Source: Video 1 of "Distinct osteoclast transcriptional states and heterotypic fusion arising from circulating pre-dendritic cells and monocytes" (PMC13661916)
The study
The authors compare human osteoclasts (multinucleated bone-resorbing cells) grown from two blood precursors, CD14+ monocytes and pre-dendritic cells (pre-DCs), and examine how the two populations contribute to osteoclast formation in mixed cultures.

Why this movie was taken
To follow cells of known origin in one culture. Each population was labelled with a different CellTracker dye (Green CMFDA or Orange CMRA) and cultured separately for 96 h with M-CSF and RANKL (50 ng/mL for monocytes, 1 ng/mL for pre-DCs) to give mononuclear or small multinucleated pre-osteoclasts. They were then mixed 1:1 and imaged about 24 h later. Display colours, assumed as in the paper's figure: yellow, monocyte-derived; cyan, pre-DC-derived. Single merged panel, widefield fluorescence, 26 frames, nominally about 10 min apart; no clock or scale bar is visible.

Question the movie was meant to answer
How do cells of the two origins behave and interact over time in the mixed culture?

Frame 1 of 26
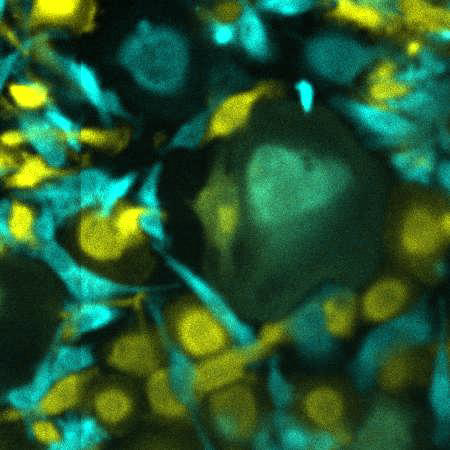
Human osteoclasts form when mononuclear precursors fuse into large multinucleated cells that resorb bone. In other work, M-CSF keeps these precursors alive, while RANKL, acting through RANK and NFATc1, switches on fusion machinery such as DC-STAMP. CellTracker dyes become trapped in the cytoplasm, so each cell carries a mark of its origin, and a cell evenly carrying both dyes has probably pooled cytoplasm by fusion. The experiment asks whether monocyte- and pre-DC-derived cells fuse with each other, and how each behaves beforehand.

About a day after mixing, fusion between origins has probably already begun. A giant, thinly spread cell at the centre carries both dyes, strongest in a thick central region, where nuclei probably cluster, and faint across its wide, flat periphery. Its dimness fits a thin cell and dye diluted among many partners. Uptake of debris or overlap of cells in widefield could also mix signals, but would less easily explain so uniform a blend.

Around it, most cells still keep a single label. Many pre-DC-derived cells are elongated, with tapering processes, whereas many monocyte-derived cells are rounded with a dim, spread skirt. Cells of both origins press against the giant cell's edge and each other. Beside it, pre-DC-derived cells touch a monocyte-derived cell, but contact alone does not show fusion.

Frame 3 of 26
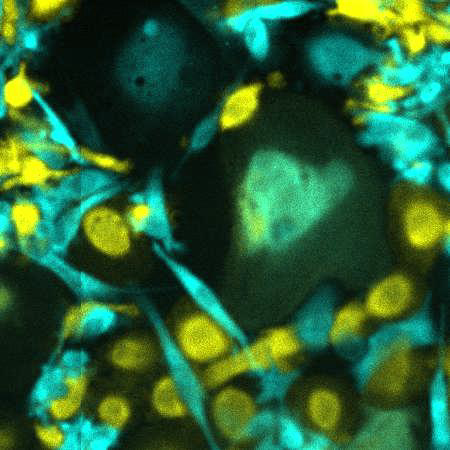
The mixed giant cell is probably taking in a monocyte-derived partner. That partner lay on the giant cell's flank as a spindle-like body with a dense spot of dye inside; one frame later the spot had reached the edge of the thick central region, and now it sits within it as a compact patch of similar size, with no separate cell left at the flank. Meanwhile the dimmer blend in the giant's thin periphery has become slightly richer in monocyte dye. If membranes fused, loose cytoplasm would flow in and mix while something compact, perhaps a nucleus or vesicles, was carried in whole. Engulfment, or a cell crawling over or under the giant, would look similar. The giant cell's flank also pulled inward, so its margin is being remodelled, presumably by actin.

Nearby, a large pre-DC-derived cell flattens: its body dims while its dark, thin margin widens, and a dye-excluding vacuole appears.

Contact does not always lead to fusion. A bright monocyte-derived cell has separated from a rounded monocyte-derived neighbour and now appears as a compact spot against a pre-DC-derived cell, which could mean overlap, engulfment or early fusion.

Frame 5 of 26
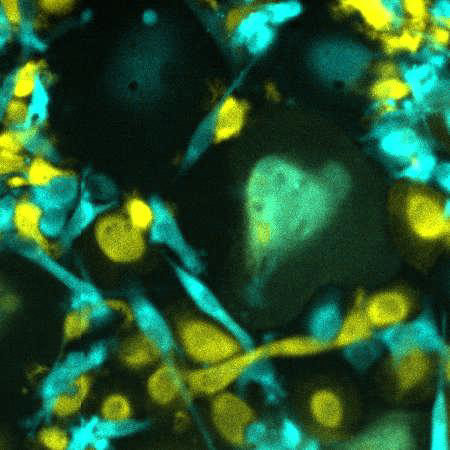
The mixed giant cell has not yet blended in its recent monocyte-derived input: the dense patch keeps its size and brightness inside the thick cytoplasm, which carries a steady two-dye blend around it. Dye free in a shared cytoplasm should spread, so the patch is more likely held in a compartment, such as a nucleus or vesicle, or in an engulfed or overlying body. A slender pre-DC-derived body also emerges below the thick region and then extends a streak back toward it; this may be a cell crawling over or under the giant cell, or one beginning to join it.

Toward the upper-right cluster, the thin skirt of a large pre-DC-derived cell lies against the giant's margin. That cell still shows essentially no monocyte dye, so the two remain separate despite a broad contact.

The compact monocyte-derived cell beside the pre-DC-derived cell now stands apart as an intact, bright body, pressed again on its rounded monocyte-derived neighbour. Its earlier halo was therefore probably overlap, not engulfment or fusion.

Along the giant cell's lower edge, a monocyte-derived cell stretches into a long strand reaching others of its origin. With one shared dye, contact and fusion look alike. The other large pre-DC-derived cell keeps dimming, consistent with further spreading.

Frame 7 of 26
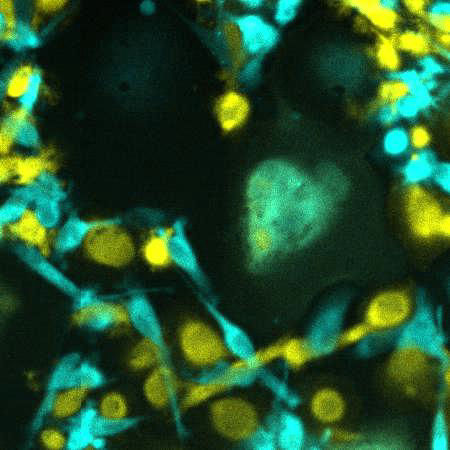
The mixed giant cell now appears to fuse with the large pre-DC-derived cell beside the upper-right cluster. Within one frame the dark border between their thin skirts breaks, a strand carrying both dyes bridges them, and monocyte dye appears inside the pre-DC-derived body, roughly tripling there. The body simultaneously loses over a third of its own dye and keeps fading. Two-way exchange through an opened pore would do this. A sheet of the giant sliding beneath could add monocyte dye, but the new signal follows the body's outline and weakens in the gap between the cells. The other large pre-DC-derived cell also dims but gains no monocyte dye, as expected from spreading alone. Broad contact surfaces are a common route to fusion in human osteoclast cultures [PMC6221100].

The giant's dense monocyte-derived patch persists. The pre-DC-derived body below becomes a separate crescent, then vanishes one frame later, by fusion and dilution or by crawling out of focus.

Elsewhere contacts are reversible. The bright monocyte-derived cell leaves its rounded neighbour and presses against a pre-DC-derived spindle, both keeping their own dye. Another spindle withdraws from a monocyte-derived partner, which rounds up. Near the lower-left cluster, a monocyte-derived and a pre-DC-derived cell overlap with patchy dyes, favouring stacking.

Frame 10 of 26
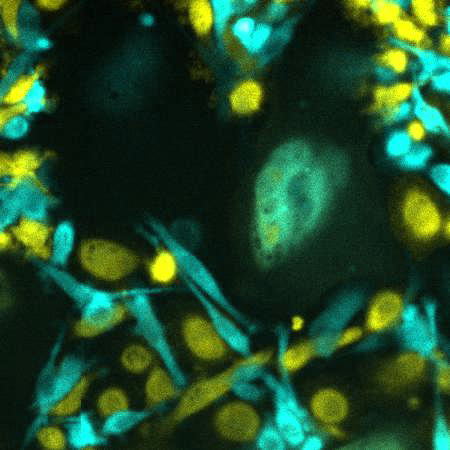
The mixed giant cell keeps exchanging contents with the large pre-DC-derived cell it has just joined, while its interior reorganises. The former pre-DC-derived body fades steadily toward the brightness of a thin sheet, its monocyte-dye share climbs toward that of the giant's periphery, and the skirts of the two cells now form one continuous field. Mixing across the joined cell explains this better than flattening, which would not raise the share of monocyte dye. Exchange is still incomplete after about 40 min, in line with the post-fusion phase of minutes to an hour reported elsewhere [PMC7554939].

Dye-excluding spaces open in the giant's thick region: small ones first, then a distinct round one, then a broader, dim oval. Vacuoles formed by endocytosis or vesicle fusion are likely, though local thinning or a nucleus coming into focus could look similar. The dense monocyte-derived patch still resists mixing.

The overlapping pair in the lower-left cluster briefly looks blended but then resolves into a pre-DC-derived body bordered by a monocyte-derived crescent, favouring stacking over fusion. The bright monocyte-derived cell withdraws a short protrusion yet stays beside its pre-DC-derived spindle without dye exchange. The monocyte-derived strand separates into several bodies, so my earlier single stretched cell was probably a chain.

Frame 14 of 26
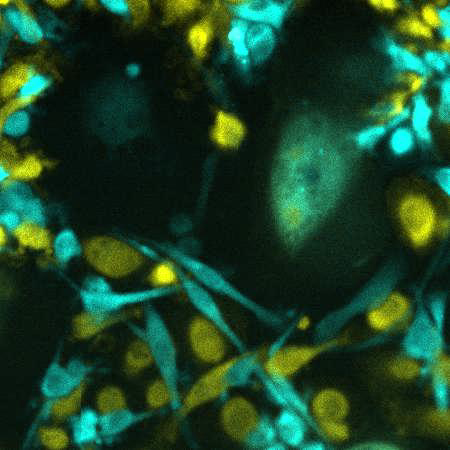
The mixed giant cell is finishing the merger with its pre-DC-derived partner, while another cell probes it without visibly joining. The former partner's body is now a faint smudge whose dye blend nearly matches the giant's periphery, as expected once cytoplasm has exchanged, and the giant's thick region tapers and advances toward it. The broad dye-poor oval shrinks to a small dark spot and the small edge vacuoles disappear, as expected if vacuoles empty or collapse, though a focus shift could contribute. Two monocyte-derived patches and a few pre-DC-derived specks persist inside, which favours dye held in compartments or engulfed material.

From the upper-right cluster, a pre-DC-derived cell extends over the giant's thin periphery, nearly reaches its thick region, then draws back slightly. It stays bright, with no dye plume, so this looks like exploratory contact.

Above, a monocyte-derived cell leaves its cluster and crawls along the giant's other flank. Faint pre-DC-derived strands on either side of it may be one thin cell passing beneath.

Within the monocyte-derived chain, two bodies quickly become one continuous spindle, so my "chain" reading is uncertain: this could be re-extension or same-origin fusion.

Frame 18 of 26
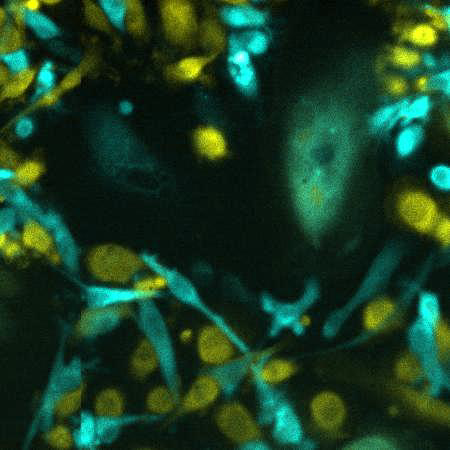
The mixed giant cell now joins its own thick region to what was the pre-DC-derived partner: the giant's main cytoplasm continues to move that way, and a dim two-dye zone fills the gap until no separate body can be made out. The fused cell is probably drawing its contents together, presumably by actomyosin and microtubule transport. No further partner clearly joins. The pre-DC-derived cell that had probed its periphery retreats to its cluster still brightly labelled, and a pre-DC-derived body touches the opposite flank for only one frame. The monocyte-derived patches persist, while the dye-poor spot enlarges modestly and a tiny vacuole-like hole briefly appears near the tip.

Below, a pre-DC-derived spindle slides off its neighbour, retracts its long tail and becomes compact, then branched. Such rapid repolarisation probably reflects actomyosin contraction followed by new actin-driven protrusions. To the giant's left, the large pre-DC-derived cell that dimmed at the start extends a thin margin around dye-excluding spaces, perhaps vacuoles or gaps enclosed by ruffles.

The monocyte-derived spindle resolves again into separate rounded bodies, weakening my suggestion of same-origin fusion. In the lower-left cluster, a pre-DC-derived body moves onto a monocyte-derived one; their uneven blend could be early mixing, but stacking remains likelier.

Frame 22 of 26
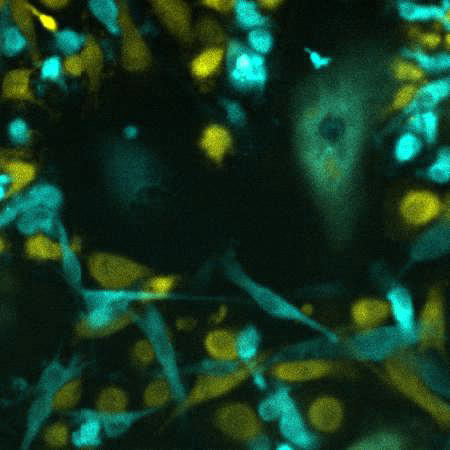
The mixed giant cell spreads its tapered end while its interior keeps remodelling, still without a visible new partner. The thick region narrows into a longer, dimmer tail, suggesting cytoplasm thinning behind an actin-driven margin. Its dye-poor spot, blurred midway, returns as a larger, sharply rounded space, most consistent with a vacuole, though a nucleus or focus change could contribute. The monocyte-derived patches persist, again favouring compartments over free mixing.

A pre-DC-derived cell from the neighbouring cluster reaches the flank again, then withdraws. A compact, intensely labelled pre-DC-derived body appears by the lower flank for one frame; a similar one with a thin protrusion lies near the upper periphery a frame later. They may be one fast cell or two; neither shows dye transfer.

Below, the branched pre-DC-derived cell becomes a spindle, while a former spindle shortens and rounds against a monocyte-derived cell. The lower-left pair resolves again into a pre-DC-derived body over a monocyte-derived crescent, favouring stacking over mixing.

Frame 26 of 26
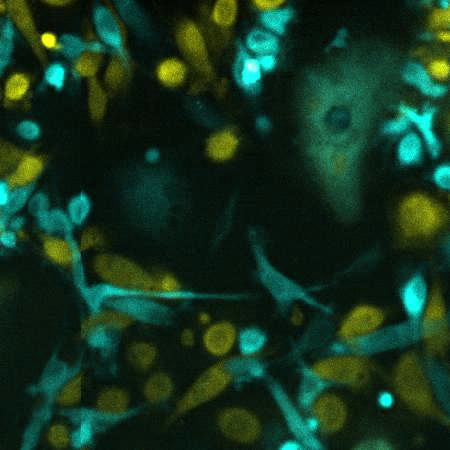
The mixed giant cell is shifting its spread cytoplasm without recruiting a clear partner: its tapered tail shortens and becomes blunt while the opposite side broadens toward the upper-right cluster, where its pre-DC-derived partner had lain, probably through rear contraction coupled to actin-driven spreading. Its round dye-poor space persists, while smaller holes appear and vanish within single frames, as transient vacuoles might. The persistent space still shows some pre-DC dye, so a nucleus or overlying cytoplasm remains possible.

At the far left, an apparently broad pre-DC-derived mass abruptly resolves into several rounded bodies, showing that close packing had mimicked one large cell. Nearby, a pre-DC-derived spindle retracts within a frame, then lengthens along its neighbour. The faint flattened cell drifts together with a small pre-DC-derived body, suggesting attachment rather than chance overlap.

Over the movie, most contacts form and break. The exception is the large pre-DC-derived cell beside the upper-right cluster, whose dye exchange with the giant makes fusion the best explanation. The giant's initial blend supports earlier mixed-origin fusion, whereas its first apparent uptake of a monocyte-derived body remains ambiguous.

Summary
Osteoclasts form when precursors adhere, fuse their membranes and pool cytoplasm, so a cell evenly carrying both CellTracker dyes probably arose by fusion between origins. Here the central giant cell already held this blend at 0 min, as did a dimmer cell at the lower edge, so some mixing came before imaging. Over the first 20 min (frames 1-3) a monocyte-derived body on its flank disappeared while the dense spot it held moved into the thick region. This may be fusion, engulfment or overlap.

The main event comes at about 40-50 min (frames 5-6): the giant appears to fuse with a large pre-DC-derived cell. Their border opens, monocyte dye roughly triples in the pre-DC-derived body, and that body's own dye falls by over a third in one frame. By about 130 min (frame 14) its blend nearly matches the giant's periphery, and by frame 18 the two thick regions are continuous. The giant's cytoplasm then shifts toward the former partner until the end (frame 26), presumably through actin remodelling and rear contraction. Small dye-poor holes come and go from frame 2, and one round space persists from about frame 10. Smaller cells repeatedly meet and part.

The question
The movie answers partly. Cells of both origins mingle and touch freely, and a giant that already contains both can fuse with a pre-DC-derived cell (frames 5-14). Most contacts are reversible: the bright monocyte-derived cell changes partners while keeping its dye (frames 5-10), and a pre-DC-derived cell probes the giant and retreats (frames 12-18). Pre-DC-derived cells are often elongated and reshape quickly, whereas many monocyte-derived cells stay rounded. One likely fusion cannot show which origin usually starts fusion, or how often. Widefield overlap, 10-min gaps and the lack of membrane and nuclear markers limit this, and both dyes weaken over the movie, so late dye transfer would be harder to see. Same-origin fusion cannot be seen with one shared dye.

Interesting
1. The giant and the large pre-DC-derived cell exchange dye quickly, then take roughly an hour and a half to even out and longer to join their thick regions. Opening and full mixing thus look like separate steps. Confidence in fusion is fairly high, since another large pre-DC-derived cell dimmed without gaining monocyte dye. Faster imaging with membrane and nuclear labels would show the pore, the nuclei and whether both partners were multinucleated. In other human cultures multinucleated osteoclasts preferred mononucleated partners [PMC6221100].

2. Monocyte dye stays in discrete patches inside the giant for more than 3 h, far longer than the joined cytoplasm takes to mix. This may be engulfed material, a vesicular store or a nucleus that kept its parent cell's dye. Confidence in a separate compartment is moderate. Confocal stacks with a nuclear dye, a membrane dye and LAMP1 or pHrodo would separate these.

3. The large pre-DC-derived cell to the giant's left loses about two thirds of its central brightness by frame 7, then partly recovers by frame 16. Recovery argues against simple bleaching and fits reversible spreading or a focus change. Confidence in spreading is moderate. Volume imaging with an actin label would test it.

4. The two origins differ in shape and apparent motility. This could affect how often each meets partners, but it may reflect RANKL dose (50 versus 1 ng/mL) or dye rather than lineage. Confidence is moderate for the difference, low for its cause. Matched RANKL, swapped dyes and automated tracking would separate these.

